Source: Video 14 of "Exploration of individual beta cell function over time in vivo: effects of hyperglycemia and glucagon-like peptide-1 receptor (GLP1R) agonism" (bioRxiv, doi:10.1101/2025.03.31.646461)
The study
The authors graft mouse pancreatic islets into the anterior chamber of the eye of recipient mice and image calcium in individual beta cells over days in the living, anaesthetised animal, under different metabolic conditions and after a GLP1R agonist, Exendin-4.

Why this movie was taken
It is the control (CTR) case, an islet in a wild-type mouse on regular chow, about 21 weeks after grafting, on day 8 of imaging. Left panel: after intraperitoneal vehicle (PBS). Right panel: the same islet after Exendin-4 (1 nmol/kg), injected later in the session. Green: GCaMP6f, a calcium sensor expressed only in beta cells, brighter when calcium rises. Magenta: PA-mCherry, delivered by adenovirus and fluorescent in a random subset of cells, used as landmarks to find the same plane. Single-plane confocal imaging, acquired at 3 Hz; blurred frames were removed. Each panel's clock runs from 0 to 699.3 s (11:39 min). Scale bar 25 µm.

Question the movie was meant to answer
What does beta cell calcium activity look like across a control islet after vehicle and after Exendin-4, and does it differ between them?

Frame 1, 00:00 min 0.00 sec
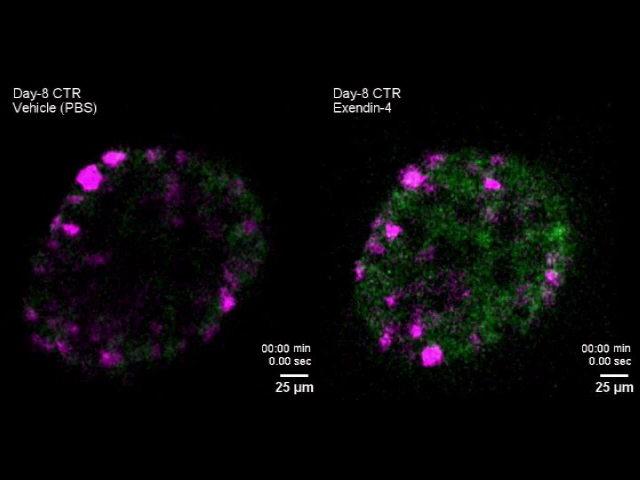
The system is a mouse islet living in the anterior chamber of the eye; by 21 weeks such grafts are normally revascularised by the host, so the beta cells sense circulating glucose. As known from other work, glucose metabolism raises ATP, closes K-ATP channels and depolarises the cell, and calcium entering through voltage-gated channels triggers insulin release. Connexin 36 gap junctions spread depolarisation between neighbours, often producing islet-wide calcium pulses or waves. Exendin-4 activates GLP1R, raising cAMP, which amplifies this glucose-dependent calcium entry and secretion. The experiment asks how the drug changes that activity in the same islet.

After vehicle, the beta cells start at low calcium: GCaMP6f is faint at the rim and almost absent in the core. After Exendin-4, GCaMP6f is moderately higher across most of the section, with a brighter group of cells at one edge, so more beta cells appear to hold raised calcium. The dark gaps between them could be vessels, non-beta cells or quiet beta cells. PA-mCherry marks mostly peripheral cells, probably because adenovirus penetrates poorly. These landmarks match only partly, so the planes may differ slightly, and one frame could catch either session between pulses; the difference is not yet a drug effect.

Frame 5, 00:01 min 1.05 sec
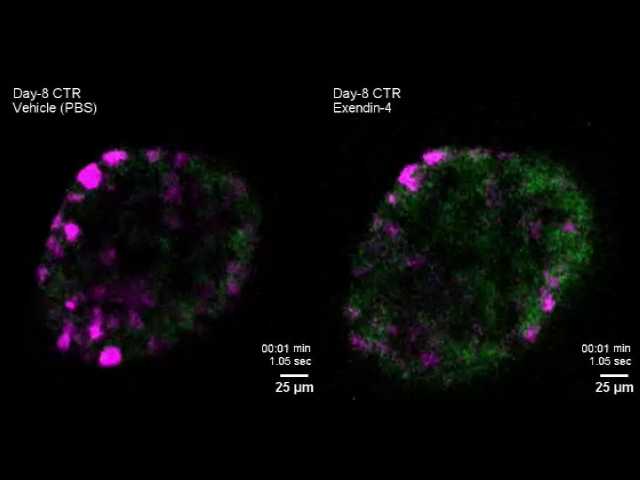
No calcium event can be read from this one-second step, because the islet itself has moved through the optical section, probably with the animal's breathing or eye movement. PA-mCherry does not report calcium and cells cannot migrate this fast, yet the landmarks change in both sessions: after vehicle, marked cells appear at the lower left margin, while after Exendin-4 similar cells vanish and others come into view along the opposite edge. Each session now resembles the plane the other showed at the start, so the earlier mismatch probably reflects momentary motion rather than a fixed offset.

After Exendin-4, GCaMP6f is now weaker in the core and stronger in peripheral beta cells, but different cells are probably being sampled, so this is not evidence of a wave. Calcium after vehicle stays low even in the new plane, and GCaMP6f remains higher after Exendin-4, so plane choice alone looks a less likely explanation for the difference.

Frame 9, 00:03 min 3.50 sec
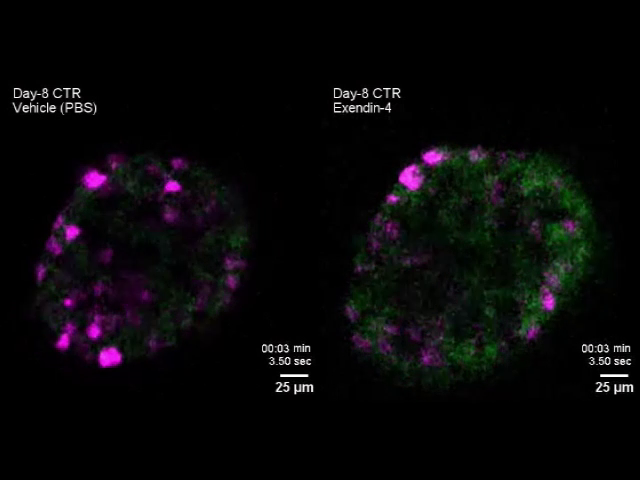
The islet is rocking back and forth through the optical section, most likely with breathing, and no beta cell calcium event stands out from that motion. After Exendin-4 the tissue leaves its plane and returns within about 2.5 s. With the same landmarks back, GCaMP6f again shows a weak core and stronger beta cells along one flank. This repeat supports the earlier reading that the core "dimming" was a change of cells sampled, and suggests calcium in those flank cells is sustained rather than pulsing on this timescale.

After vehicle, the islet swings through the Exendin-4 session's current plane and then into another, where a PA-mCherry cell appears near the upper margin. GCaMP6f stays faint throughout. Because both sessions now visit similar landmark sets, the higher signal after Exendin-4 is hard to blame on depth. It fits cAMP-amplified calcium entry, but blood glucose, later time in the session or imaging gain could also contribute.

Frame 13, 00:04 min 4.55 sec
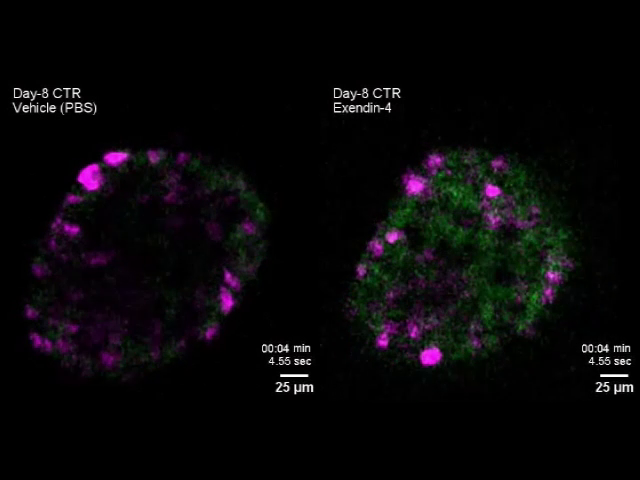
The beta cells show no separable calcium event in this second. The islet has swung again, and the two sessions have exchanged planes: vehicle now shows the PA-mCherry landmarks seen after Exendin-4 a second ago, and Exendin-4 shows a close match to vehicle's previous set. The broader GCaMP6f signal across the core after Exendin-4 therefore comes from newly sampled cells, not from a calcium wave spreading inward.

The exchange allows a matched comparison, and in both planes GCaMP6f is higher after Exendin-4. That strengthens the case for raised beta cell calcium, consistent with GLP1R-cAMP signalling, though glucose, session time and gain remain uncontrolled here.

In the plane with a weak core, vehicle also shows its faint GCaMP6f mainly along the same flank. I earlier suggested sustained calcium in those flank cells; the shared pattern could instead reflect sensor expression or poorer light recovery from the core, so it is probably not drug-specific.

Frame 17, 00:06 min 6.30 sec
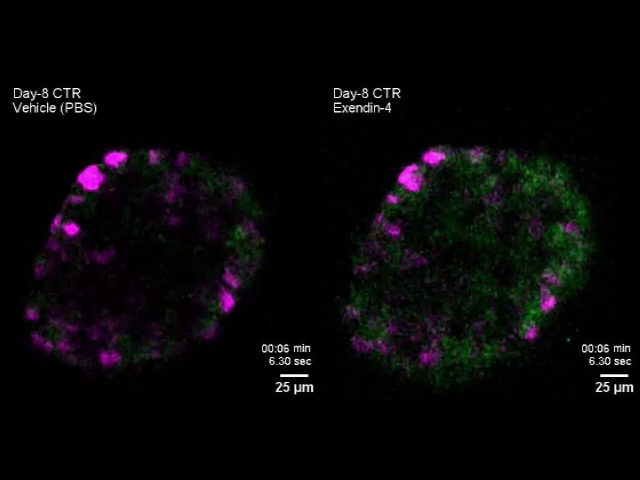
Both sessions now show nearly the same beta cells at once, giving the cleanest comparison so far. Vehicle held its plane over these 1.75 s, while the islet after Exendin-4 swung back into it, with the PA-mCherry landmarks lining up around the rim. Most of the core's loss of GCaMP6f after Exendin-4 is therefore again a change of cells sampled. Beneath the motion, though, calcium after Exendin-4 is drifting down: each time the same plane returns, GCaMP6f is a little lower, by roughly a tenth over 5 s, while vehicle stays flat.

In this shared plane, GCaMP6f is clearly higher after Exendin-4 in beta cells along the right flank and lower margin, and more modestly higher in the core. PA-mCherry is no brighter than after vehicle, which argues against a general gain in brightness, though the GCaMP6f channel could have been set separately. A slow fall of this kind suggests cells coming down from an earlier active phase as they clear calcium, rather than a level held steady by GLP1R-cAMP signalling; that is a guess from a short stretch.

After vehicle, with the plane steady, a small group of right-flank beta cells looks marginally brighter, but this is within frame-to-frame flicker. No coordinated pulse appears in either session.

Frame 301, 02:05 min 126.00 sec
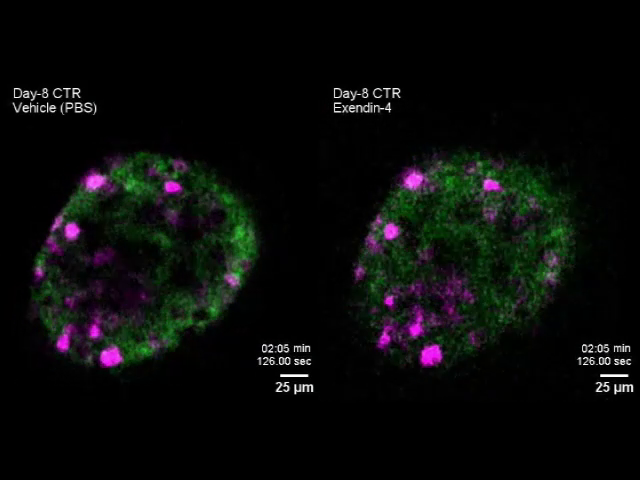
Beta cells have begun to pulse together in both sessions. After vehicle, calcium rises across the whole section four times, peaking near 29, 60, 89 and 119 s, with near-silence between. In the second pulse, right-flank cells brighten first at 54 s and the section fills within 2–3 s, in recurring planes, so motion cannot explain it. The fourth begins near 113 s and is fading by 126 s, earlier in the core than along the right flank. Such a spread is probably K-ATP-driven depolarisation passed through connexin 36 junctions, with calcium falling as the cells repolarise and pump it out.

After Exendin-4, calcium first drains away slowly until about 45 s. That is much slower than a pulse's decay and looks like the tail of an active phase that began before recording, so the high starting signal was not a stable drug-raised level. Brief, weaker pulses of about 5 s then peak near 53, 68, 88 and 110 s, and another is climbing at 124–126 s. The intervals are already shorter than vehicle's roughly 30 s.

Because vehicle alone pulses, Exendin-4 is not required for it. Frequency, duration and peak size are the fairer comparison.

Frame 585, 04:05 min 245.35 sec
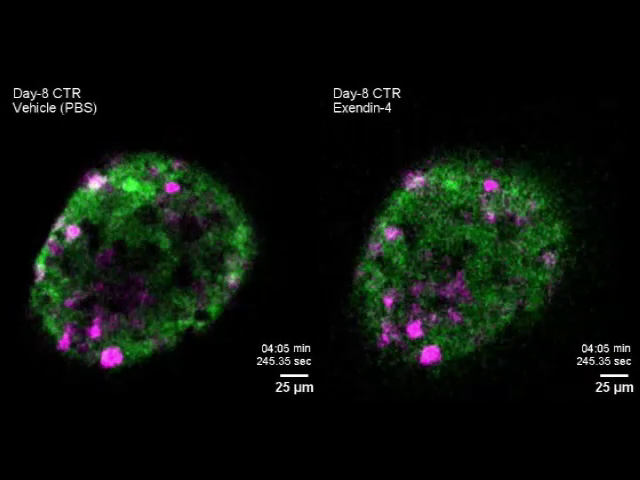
Beta cells are in another islet-wide calcium rise in both sessions, part of a continuing rhythm. Since 126 s, vehicle has pulsed near 150, 179 and 210 s and is now in a fourth pulse, about 30 s apart. The Exendin-4 session has pulsed near 135, 158, 181, 204 and 226 s and is starting its next, about 23 s apart. Its pulses have also grown in size and lengthened from about 5 s to roughly 10 s, so more of each cycle is spent with raised calcium.

In the current vehicle pulse, right-flank and upper-margin cells brighten first, at 238 s, and core and lower margin follow within about 2 s. The flank looks dimmer at 245 s only because the islet has swung to another plane; a second earlier it was among the brightest regions. After Exendin-4, beta cells are almost silent until 239 s, begin to brighten across core and rim within 1–2 s, and are still climbing at 245 s. This broad recruitment fits electrically coupled cells crossing threshold together, probably through connexin 36.

The near-coincident rises are chance, because the sessions were recorded separately. The shorter cycle fits a GLP1R-cAMP effect, but blood glucose and time in the session are not controlled here.

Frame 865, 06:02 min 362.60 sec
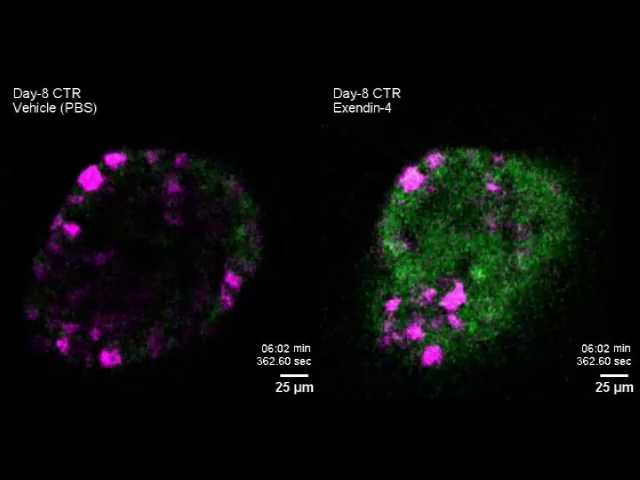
Beta cells in the vehicle session are in the silent phase between pulses. They have fired near 275, 306 and 339 s since the last note, about 32 s apart, and GCaMP6f is now nearly absent across core and rim, including when the islet swings through the plane that was bright at 245 s. The faint signal left along the right flank matches earlier rests. K-ATP channels and other potassium currents probably hold the coupled cells below threshold.

After Exendin-4, beta cells are in an active phase that began near 354 s and has kept calcium raised for about 8 s in every plane visited. It is not a continuation of the 245 s rise: calcium has fallen to rest and risen again several times, with pulses near 270, 320 and 341 s and one longer, double-peaked rise near 285–300 s. These pulses mostly come 20–23 s apart and last about 7–12 s, so the silent gaps are shorter than after vehicle while the pulses themselves are of similar length.

A rise in GLP1R-driven cAMP could bring the cells back to threshold sooner. This frame's contrast between quiet and active sessions is still mainly phase.

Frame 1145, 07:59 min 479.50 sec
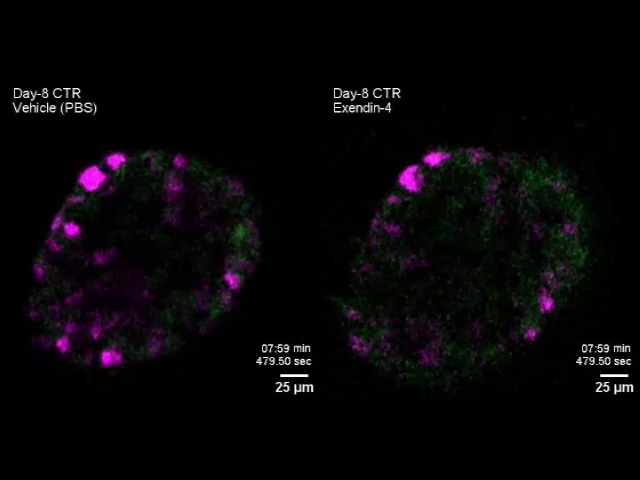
Beta cells in the Exendin-4 session have just left an active phase and are silent between pulses. Since 363 s they have pulsed near 386, 406, 428, 450 and 469 s, about 21 s apart, and calcium fell across core and rim from 470 to about 474 s. Motion does not explain the low signal, because at about 477 s the islet passes through a plane with closely matching PA-mCherry landmarks, including the large marked cell low in the core, and GCaMP6f there is far weaker than at 363 s. PA-mCherry stays bright, which argues against lost focus or general bleaching.

Raised calcium after Exendin-4 is therefore not a permanent plateau. The coupled cells probably repolarised together through K-ATP and other potassium currents, with pumps clearing calcium, so cAMP signalling does not abolish the silent phase.

Vehicle beta cells have pulsed near 370, 403, 437 and 465 s and are also quiet now, with only the familiar faint right-flank signal. With both sessions at rest, much of the starting gap in GCaMP6f has closed. The remainder, about one and a half times brighter after Exendin-4, could be imaging as easily as resting calcium.

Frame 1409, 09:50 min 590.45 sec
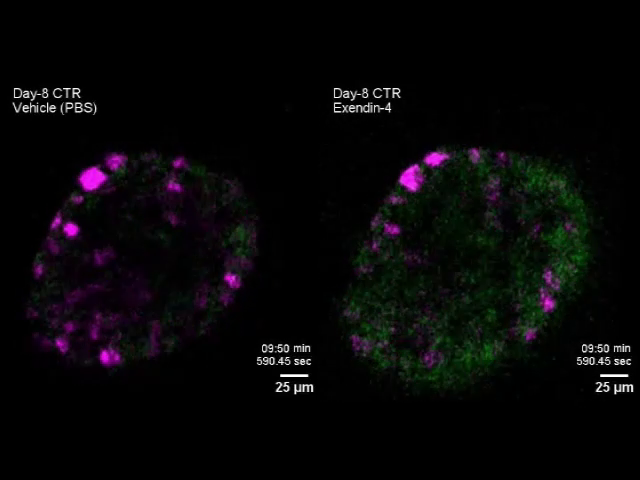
Beta cells in the Exendin-4 session have fired a brief islet-wide calcium pulse. GCaMP6f is low at 584 s, climbs within about 2 s, strongest in the upper right cells, fills core and rim by 588 s, and is fading by 589–590 s. Changing planes distort the exact peak, but two moments with similar PA-mCherry landmarks, 587 and 589 s, show upper cells dimming while lower-margin cells brighten. This suggests a wave crossing the islet in a few seconds, probably depolarisation spreading through connexin 36 junctions.

This pulse lasts about 5 s, half the usual length. Earlier in this interval the same cells did the opposite: from about 504 to 531 s calcium stayed raised for some 27 s. Around 515–518 s the core and upper left dimmed while right-flank cells stayed bright, and then the whole section brightened again. The flank cells appear to have bridged two pulses, so cells can leave the active phase locally while neighbours hold it. Ordinary pulses near 488, 547 and 568 s complete the series, so active phases after Exendin-4 vary widely in length.

Vehicle beta cells are silent at 590 s, after pulses near 500, 528 and 563 s, each about 8–11 s long. Their rhythm is slower but steadier.

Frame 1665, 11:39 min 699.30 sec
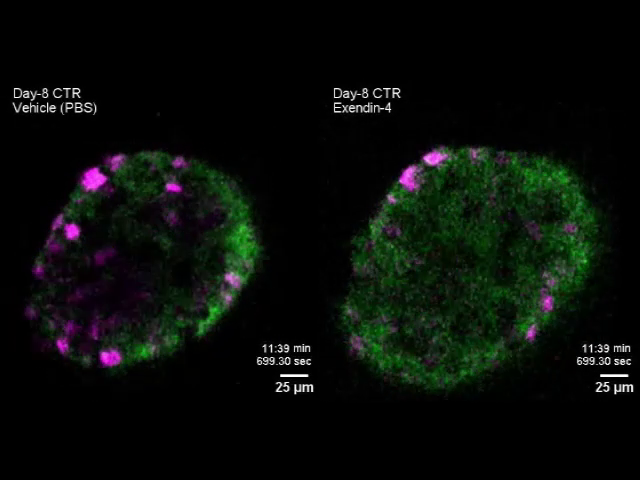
Beta cells are in an islet-wide active phase in both sessions as the movie ends. After vehicle, pulses near 597, 630 and 667 s have kept the rhythm, now about 33 s apart. The last one starts in right-flank and upper-margin cells at 689–690 s and reaches the lower margin by 693 s; at 699 s the core looks dimmer while the flank stays bright, as in the 119 s pulse.

After Exendin-4, pulses near 607, 624, 640, 662 and 684 s came 16–23 s apart. The 684 s pulse has only just faded when the next begins: cells are low at 691–693 s, then brighten in similar planes from 694 to 697 s and stay high. The lower margin seems to lead, unlike the upper-right lead at 588 s, so the starting site may vary.

Exendin-4 cells fill the core more evenly, whereas much of the vehicle core stays dark. I would not read this as recruitment by the drug, because the vehicle islet now spends more time in planes with a weak core, and its PA-mCherry has dimmed too. The firmer difference is rhythm: beta cells start a new pulse about every 21 s after Exendin-4 and about every 32 s after vehicle.

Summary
The beta cells of this grafted islet behave as an electrically coupled network that alternates between islet-wide calcium rises and silence. In other islets, K-ATP closure drives depolarisation, connexin 36 shares it and calcium triggers insulin release; here GCaMP6f reports only the calcium. After vehicle, 22 pulses begin at steady intervals of about 32 s (SD 2 s), each roughly 9–10 s wide at half height, from 29 s to the end. After Exendin-4, calcium starts raised and drains over 45 s, probably the tail of an earlier active phase. Brief, weak pulses then begin at 53 s, grow until about 150 s, and continue at intervals of about 21 s (SD 3 s), some 31 peaks in all. Tissue motion repeatedly changes which cells are sampled, but the pulses recur in every plane.

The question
In this islet the two sessions differ mainly in tempo. Pulses come about 1.5 times as often after Exendin-4, yet their typical width is the same (near 10 s). The silent gap is therefore what shortens, and after 140 s calcium is above half-maximal about 47% of the time, against 29% after vehicle. Pulse length also varies more after Exendin-4, from about 5 s (588 s) to 27 s (504–531 s). The silent phase is not abolished. Brightness is a poorer guide: Exendin-4 resting signal is higher, but the panels may be displayed or acquired differently, and the vehicle islet drifts late to planes with a weak core. Untreated recordings of this graft on days 0 and 7 had typical intervals near 38 and 27 s, so 21 s is faster than either, though the day-to-day spread is large. In tissue slices, exendin-4 given with stimulatory glucose raised oscillation frequency 20–32% and duration only about 10%, but did little when added to already active cells (PMC10826511). A drug effect is therefore likely, not proven: this is one islet, the drug always came second, glucose is not shown, and removed frames make the clock approximate. Uniform time compression would have shortened the pulses too, which it did not.

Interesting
First, the drug seems to shorten the wait for the next pulse rather than hold cells active. cAMP may add depolarising current or speed recovery from potassium-channel inhibition. Fairly confident of the pattern, unsure of the mechanism. Test: clamp glucose, repeat with vehicle given twice, and block GLP1R with exendin-9.

Second, right-flank beta cells keep a faint signal at rest, brighten first in over half of the vehicle pulses, and are usually last to fade in both sessions. During the long Exendin-4 rise they stayed bright near 517 s while the core and upper left dimmed. They may be more excitable and slower to repolarise, though motion limits timing to about 1 s. Test: motion-corrected lags per cell, then silence those cells optically.

Third, the starting region after Exendin-4 is less consistent, for example upper right at 588 s and lower margin at 694 s. Leader cells elsewhere lie at the periphery and change identity as the wave axis rotates (PMC11820133). Low confidence, because planes changed. Test: fast volumetric imaging, with and without connexin 36.

